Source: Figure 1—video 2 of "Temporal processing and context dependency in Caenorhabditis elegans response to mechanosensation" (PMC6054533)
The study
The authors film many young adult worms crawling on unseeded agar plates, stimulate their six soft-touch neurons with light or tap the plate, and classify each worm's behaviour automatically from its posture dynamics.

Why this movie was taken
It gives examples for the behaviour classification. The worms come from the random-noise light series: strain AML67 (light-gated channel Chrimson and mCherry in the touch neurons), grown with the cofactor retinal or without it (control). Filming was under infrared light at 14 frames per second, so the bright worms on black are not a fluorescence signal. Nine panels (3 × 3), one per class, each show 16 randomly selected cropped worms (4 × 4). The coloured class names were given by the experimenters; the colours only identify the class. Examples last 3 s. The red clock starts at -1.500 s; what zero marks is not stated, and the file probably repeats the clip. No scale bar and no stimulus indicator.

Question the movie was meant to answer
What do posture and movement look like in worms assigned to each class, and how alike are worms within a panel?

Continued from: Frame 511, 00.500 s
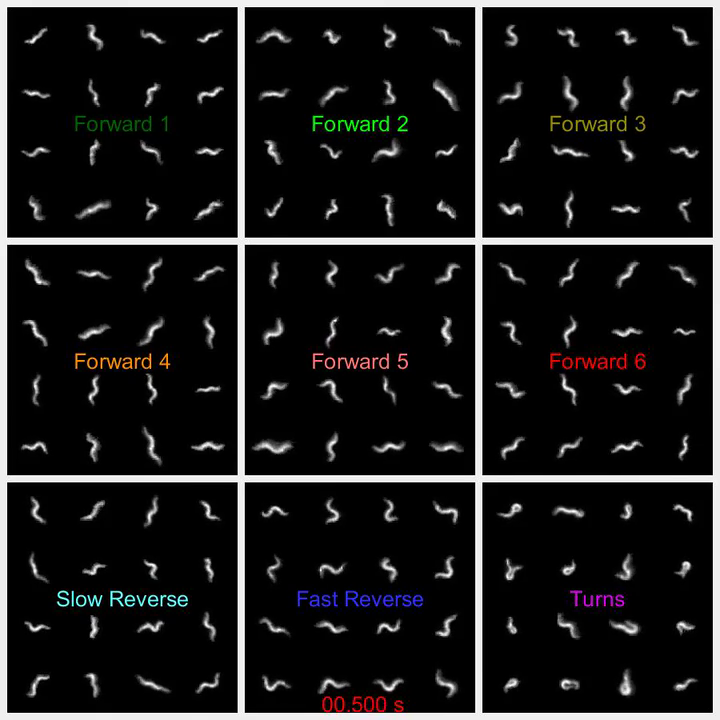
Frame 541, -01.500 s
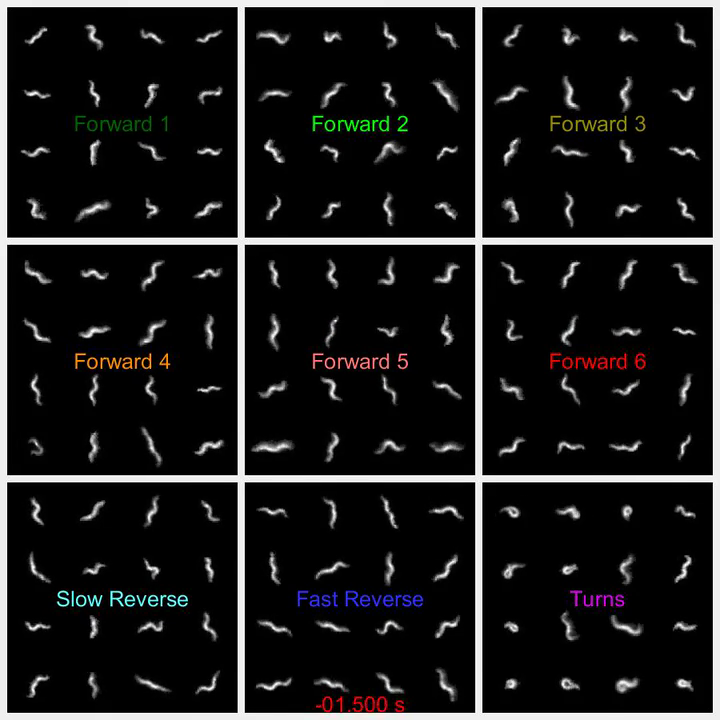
The Fast Reverse worms share deep bends but not a common wave phase, so each animal's rhythm is probably timed internally rather than reset by one event. One worm replaces a crest with a trough between 0.5 and 1.0 s while a neighbour does the opposite, and a third folds one end into a tight hook by 1.0 s. Another keeps much the same bent outline to about 1.3 s. Rates differ between animals, from about 0.2 to 0.8 Hz in this part of the clip, so drive to A-type motor neurons probably varies too.

The Forward 5 worms keep inverting as well: about 14 of 16 swap their mid-body bend between 0.5 s and the end, much as in Fast Reverse. The two classes are thus close in tempo here and differ more in how deeply the body bends.

In Turns, the terminal loop again opens into an S by 1.0 s, while the self-crossed worm stays looped. Forward 1 and Slow Reverse barely change. The final jump is replay.

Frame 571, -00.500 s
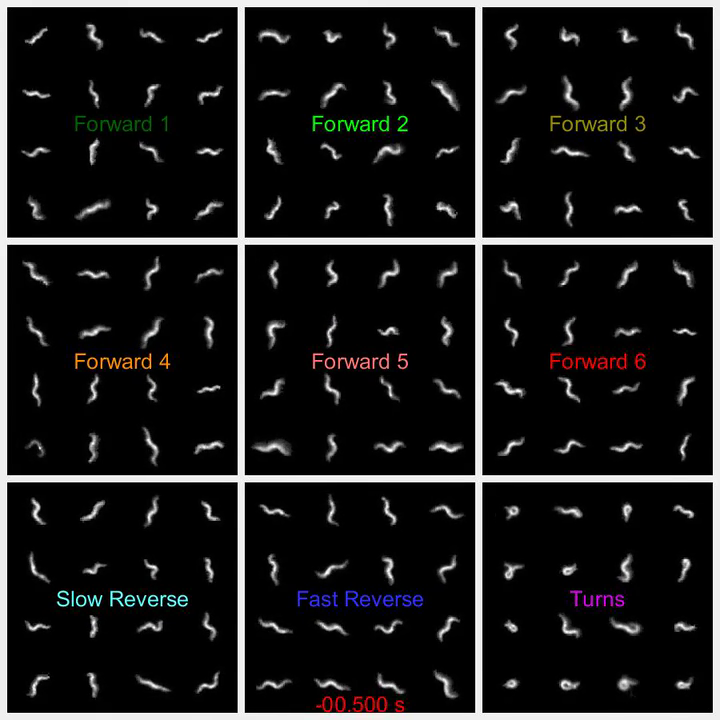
The Forward 5 worms alternate their body-wall muscle at similar rates but independent phases. Within this second one central trough becomes a crest, a neighbour's crest gives way to a trough, and a third swaps its mid-body bend to the opposite side, while depth stays much the same. Half a cycle in up to a second supports roughly 0.5 Hz, so B-type motor neurons are probably passing on a steady rhythm that each worm times for itself. Forward 4 worms do the same slightly more slowly, near 0.4 Hz, and most of them also swap their mid-body bend in this second.

In Fast Reverse, one crest again becomes a trough, while straighter worms mainly deepen into an S or a hook.

In Turns, a hooked worm closes to a near-ring by about -1.0 s, whereas an open S curls one end more gradually, so loop entry varies in timing. Forward 1 and Slow Reverse barely change. This is replay.

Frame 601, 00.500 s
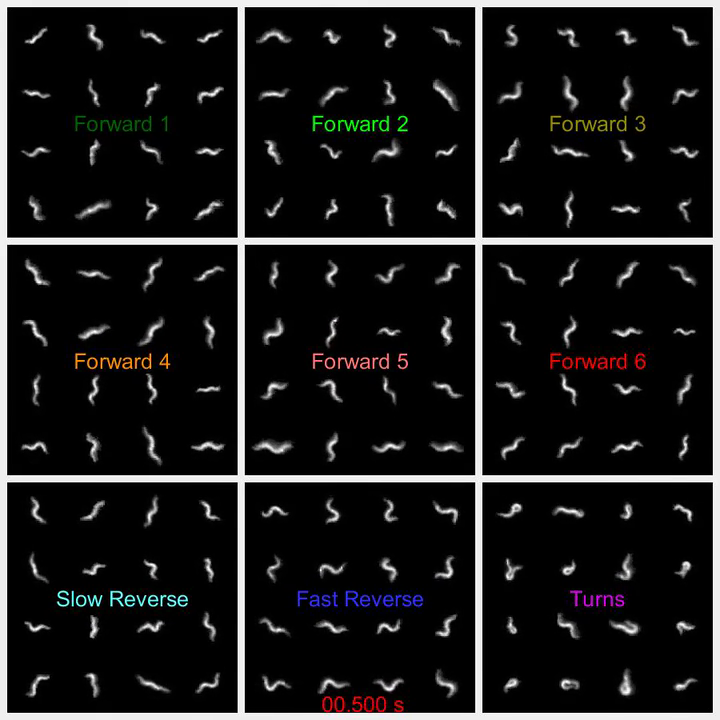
The Forward 5 worms carry bends along the body at fairly constant depth. One opens a terminal hook into an S by about zero as the opposite bend develops toward its other end, and another strengthens a bend at one extremity, forming a hook by 0.2 s. If the class label is right, the first shows a bend moving tailward, as expected from B-type motor neurons, and the second may show head and neck motor neurons starting the next bend.

Forward 3 worms reshape too, one from a crest to a trough, but their waves run at about 0.2 to 0.4 Hz against 0.4 to 0.5 Hz in Forward 5. Their bends can be at least as deep, so the difference lies mainly in tempo.

Fast Reverse worms again deepen into S shapes, drawing their ends closer together, which fits rising alternating muscle contraction without a sharp onset at zero.

In Turns, one coil opens to a shallow wave and another to a C, while a hooked worm curls more tightly, so phases remain individual. Forward 1 and Slow Reverse barely change. This is replay.

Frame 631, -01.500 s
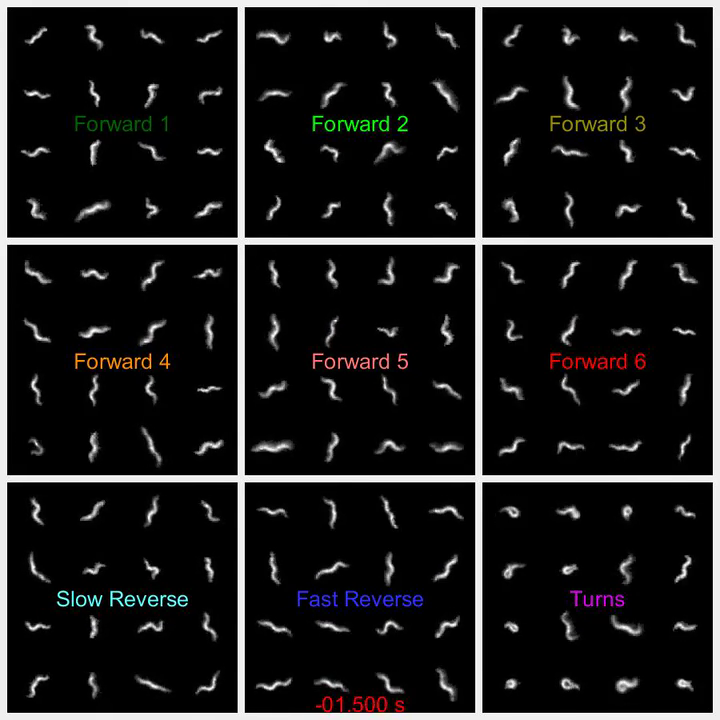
The Fast Reverse worms pass deep bends along the body as continuous travelling waves. In two neighbours, bends on opposite sides of the two bodies reach mid-body and move on toward the far end by 1.2 s. Typical waves cover about 0.45 body lengths per second, or roughly 0.6 Hz. If the class label is right, the bends travel headward, with A-type motor neurons handing contraction from one muscle region to the next. Another worm curls one end into a tight hook by 1.2 s; its waves run away from that end, so the hook is probably a deep new bend at the tail.

In Turns, the terminal loop opens into an S by 1.0 s. A C-shaped worm, however, seems to draw its ends back toward a ring by about 1.1 s, so opening to a C need not mean the turn has ended.

Forward 1 and Slow Reverse barely reshape. The last postures are replay.

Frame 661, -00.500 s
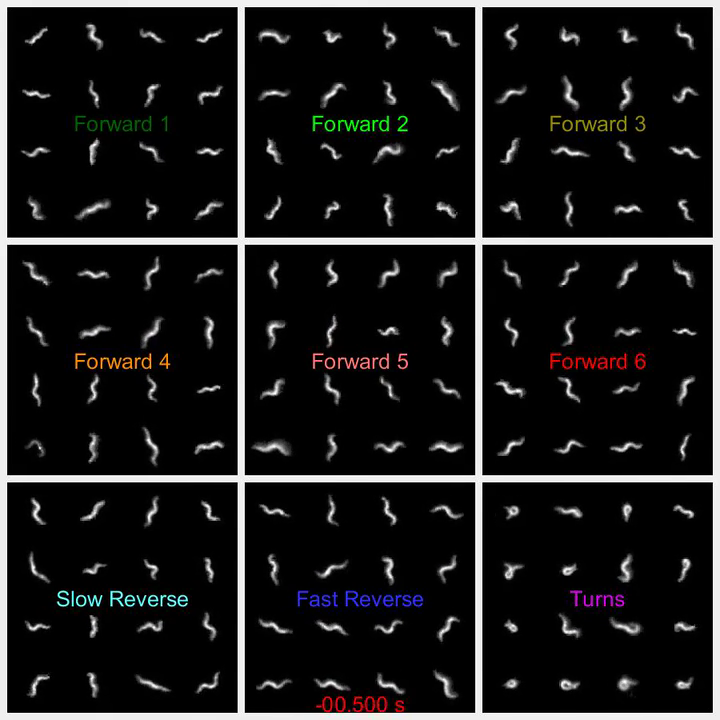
The Turns worms begin to loosen a few coils within this second, alongside entries into new ones. One closed ring frees a tapering end that lengthens by -0.5 s and another coil starts to open, while a neighbour with one hooked end straightens into a shallow wave. Meanwhile a hooked worm closes to a near-ring and an open S curls one end. Most of the nine initial coils are still looped at -0.5 s. Deep bending probably passes along the body on each worm's own schedule, perhaps from a neck burst by SMD and RIV motor neurons.

In Fast Reverse, nearly straight worms gain additional bends along the body, so alternating contraction is recruiting more muscle regions as well as deepening existing bends.

Most Forward 1 and Slow Reverse worms barely move, yet stay curved, though a few shift one end while the rest of the body holds still, perhaps a head movement. Low wave speed is thus not slackness: muscle probably keeps graded one-sided tone, although friction with agar could also hold the shape. This is replay.

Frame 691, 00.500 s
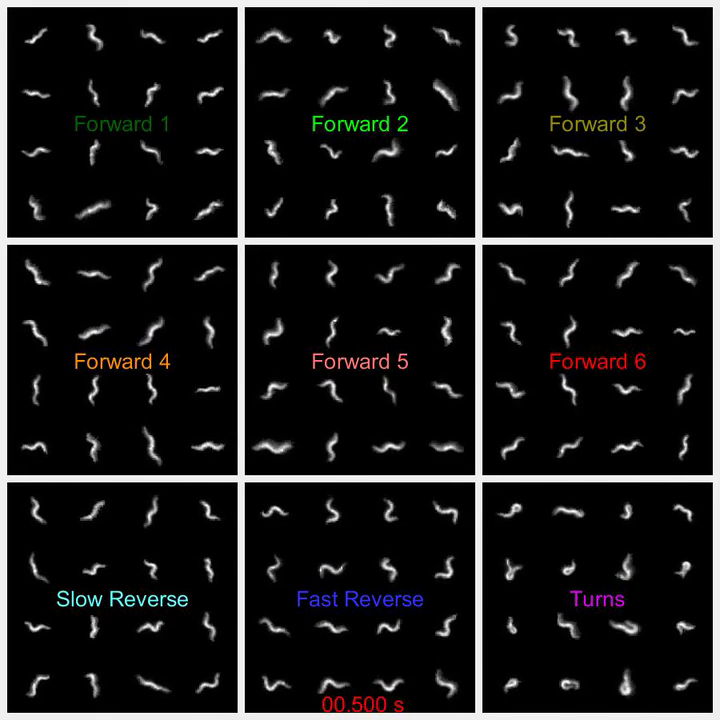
The Turns worms leave their coils in at least two ways. In two of them the loop survives while a free arm lengthens, leaving the loop at one extremity by 0.5 s. The deep bend therefore moves along the body, probably by handing contraction from one muscle region to the next. Another ring instead widens into a C, as though tone falls along much of the contracted side. My earlier notes treated loop migration as one worm's behaviour, but it is shared. One shallow wave meanwhile folds more tightly, so entry still overlaps with exit.

In Fast Reverse, one worm's terminal hook sharpens mainly after 0.3 s, while neighbours deepen their S shapes gradually from before zero. The hook forms at the end its waves run away from, and across the panel that end bends more deeply than the far end in this second. Hook and wave are thus probably one process, with A-type motor neurons starting deeper bends at the tail if the class label is right.

Forward 6 worms cycle fastest of the forward classes, near 0.6 Hz; one turns an S into a trough. Forward 1 and Slow Reverse barely change. This is replay.

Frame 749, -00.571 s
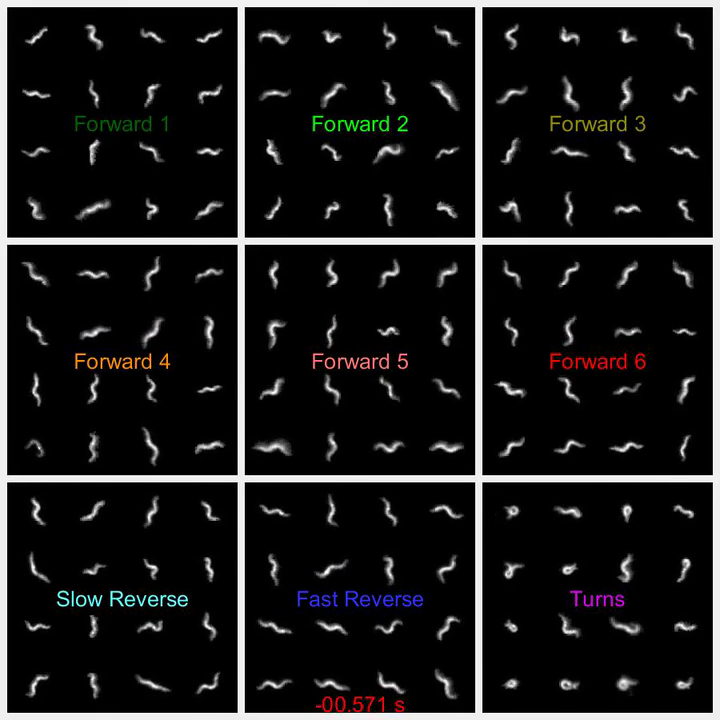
One Turns worm carries a deep bend through nearly its whole life here, giving both entry and exit in a single animal. It starts as a hook with a free arm, closes to a ring by about -1.2 s and is still closed at -0.6 s; in the later phase, shown just before the reset, its loop sits at one extremity to about 0.8 s and opens to an S by 1.1 s. Earlier I treated this worm mainly as an exit. It stays looped for about 2 s, roughly one crawling cycle at the 0.5 Hz I estimated, so the turn may be one exaggerated bend, started by neck drive (SMD and RIV are candidates) and carried tailward by B-type motor neurons. Its ends cannot be followed through the ring, so that direction is a guess. The self-crossed neighbour stays looped to 1.1 s.

Fast Reverse worms move bends at 0.6 to 0.7 Hz both early, once started, and late; what changes is depth, shallow early and deep late. Forward 1 and Slow Reverse barely change. This is replay.

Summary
Crawling *C. elegans* move by passing alternating dorsal and ventral muscle contraction along the body. In other work, B-type motor neurons carry this wave tailward for forward crawling and A-type carry it headward for reversal. One 3 s example (-1.5 to about 1.4 s) replays throughout, so later passes add no animals.

The forward classes are ordered by wave rate: median about 0.07, 0.2, 0.3, 0.4, 0.5 and 0.6 Hz from Forward 1 to Forward 6, at similar bend depth. Slow Reverse worms creep at about 0.08 Hz. Most Fast Reverse waves are almost still at -1.5 s, run at 0.6 to 0.7 Hz by about -0.9 s (about 1 Hz in the quickest) and stay near 0.6 Hz, while bend amplitude roughly doubles by 1.4 s. Turns worms entered and left loops individually: about nine were closed at -1.5 s, eight or so still at -0.5 s, and about six of the nine had opened by 1.4 s, while at least one had newly curled.

No panel-wide jump occurred at zero, so I cannot attribute any posture to touch-neuron activation.

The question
The movie answers this partly. Turns worms are the clearest class by posture, with closed or deeply hooked bodies (-1.5 s), though they vary in phase and some are open. Fast Reverse worms share a sequence, start of the wave then deepening (-1.5, -0.5 and 0.5 s), but not a common wave phase. Forward 1 and Slow Reverse worms are alike within panels in barely reshaping, and cannot be told apart by eye. Forward 2 to 6 share S and C shapes and differ mainly in tempo: worms within a panel are alike in rate, neighbouring classes can meet at their edges, and phases are independent. Cropping removes displacement and head and tail are not marked, so this movie cannot verify forward against reverse; a companion movie of one worm with its head marked does show bends moving tailward in forward classes and headward in Fast Reverse. Sixteen worms per class give no measure of classification accuracy.

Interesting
1. Fast Reverse waves start from near standstill shortly after -1.5 s, then deepen at a nearly constant rate. The examples probably include the switch into reversal. Deepening appears first at the end where waves arise (-0.5 to 0.5 s), the tail if the label is right, so A-type motor neurons there are likelier drivers than head and neck. The timing is clear, the cause uncertain. Calcium imaging of AVA and A-type motor neurons along the body, aligned to reversal onset and with and without retinal, would test it.

2. Turns worms exit in at least two ways: some loops end up at one extremity, while others widen into a C; one stays crossed at mid-body to the end. These may be different turn types or one bend at different phases. I am moderately sure of the shapes, not of the mechanism. Head-marked, higher-resolution tracking, with RIV or SMD silenced, could separate them.

3. Forward 1 and Slow Reverse worms stay curved while hardly moving, though a few bend one end alone, perhaps the head. Muscle may hold one-sided tone, or agar friction may preserve the shape. I am confident of the posture only. Muscle calcium imaging, and relaxing muscle optogenetically on surfaces of different friction, would distinguish these.

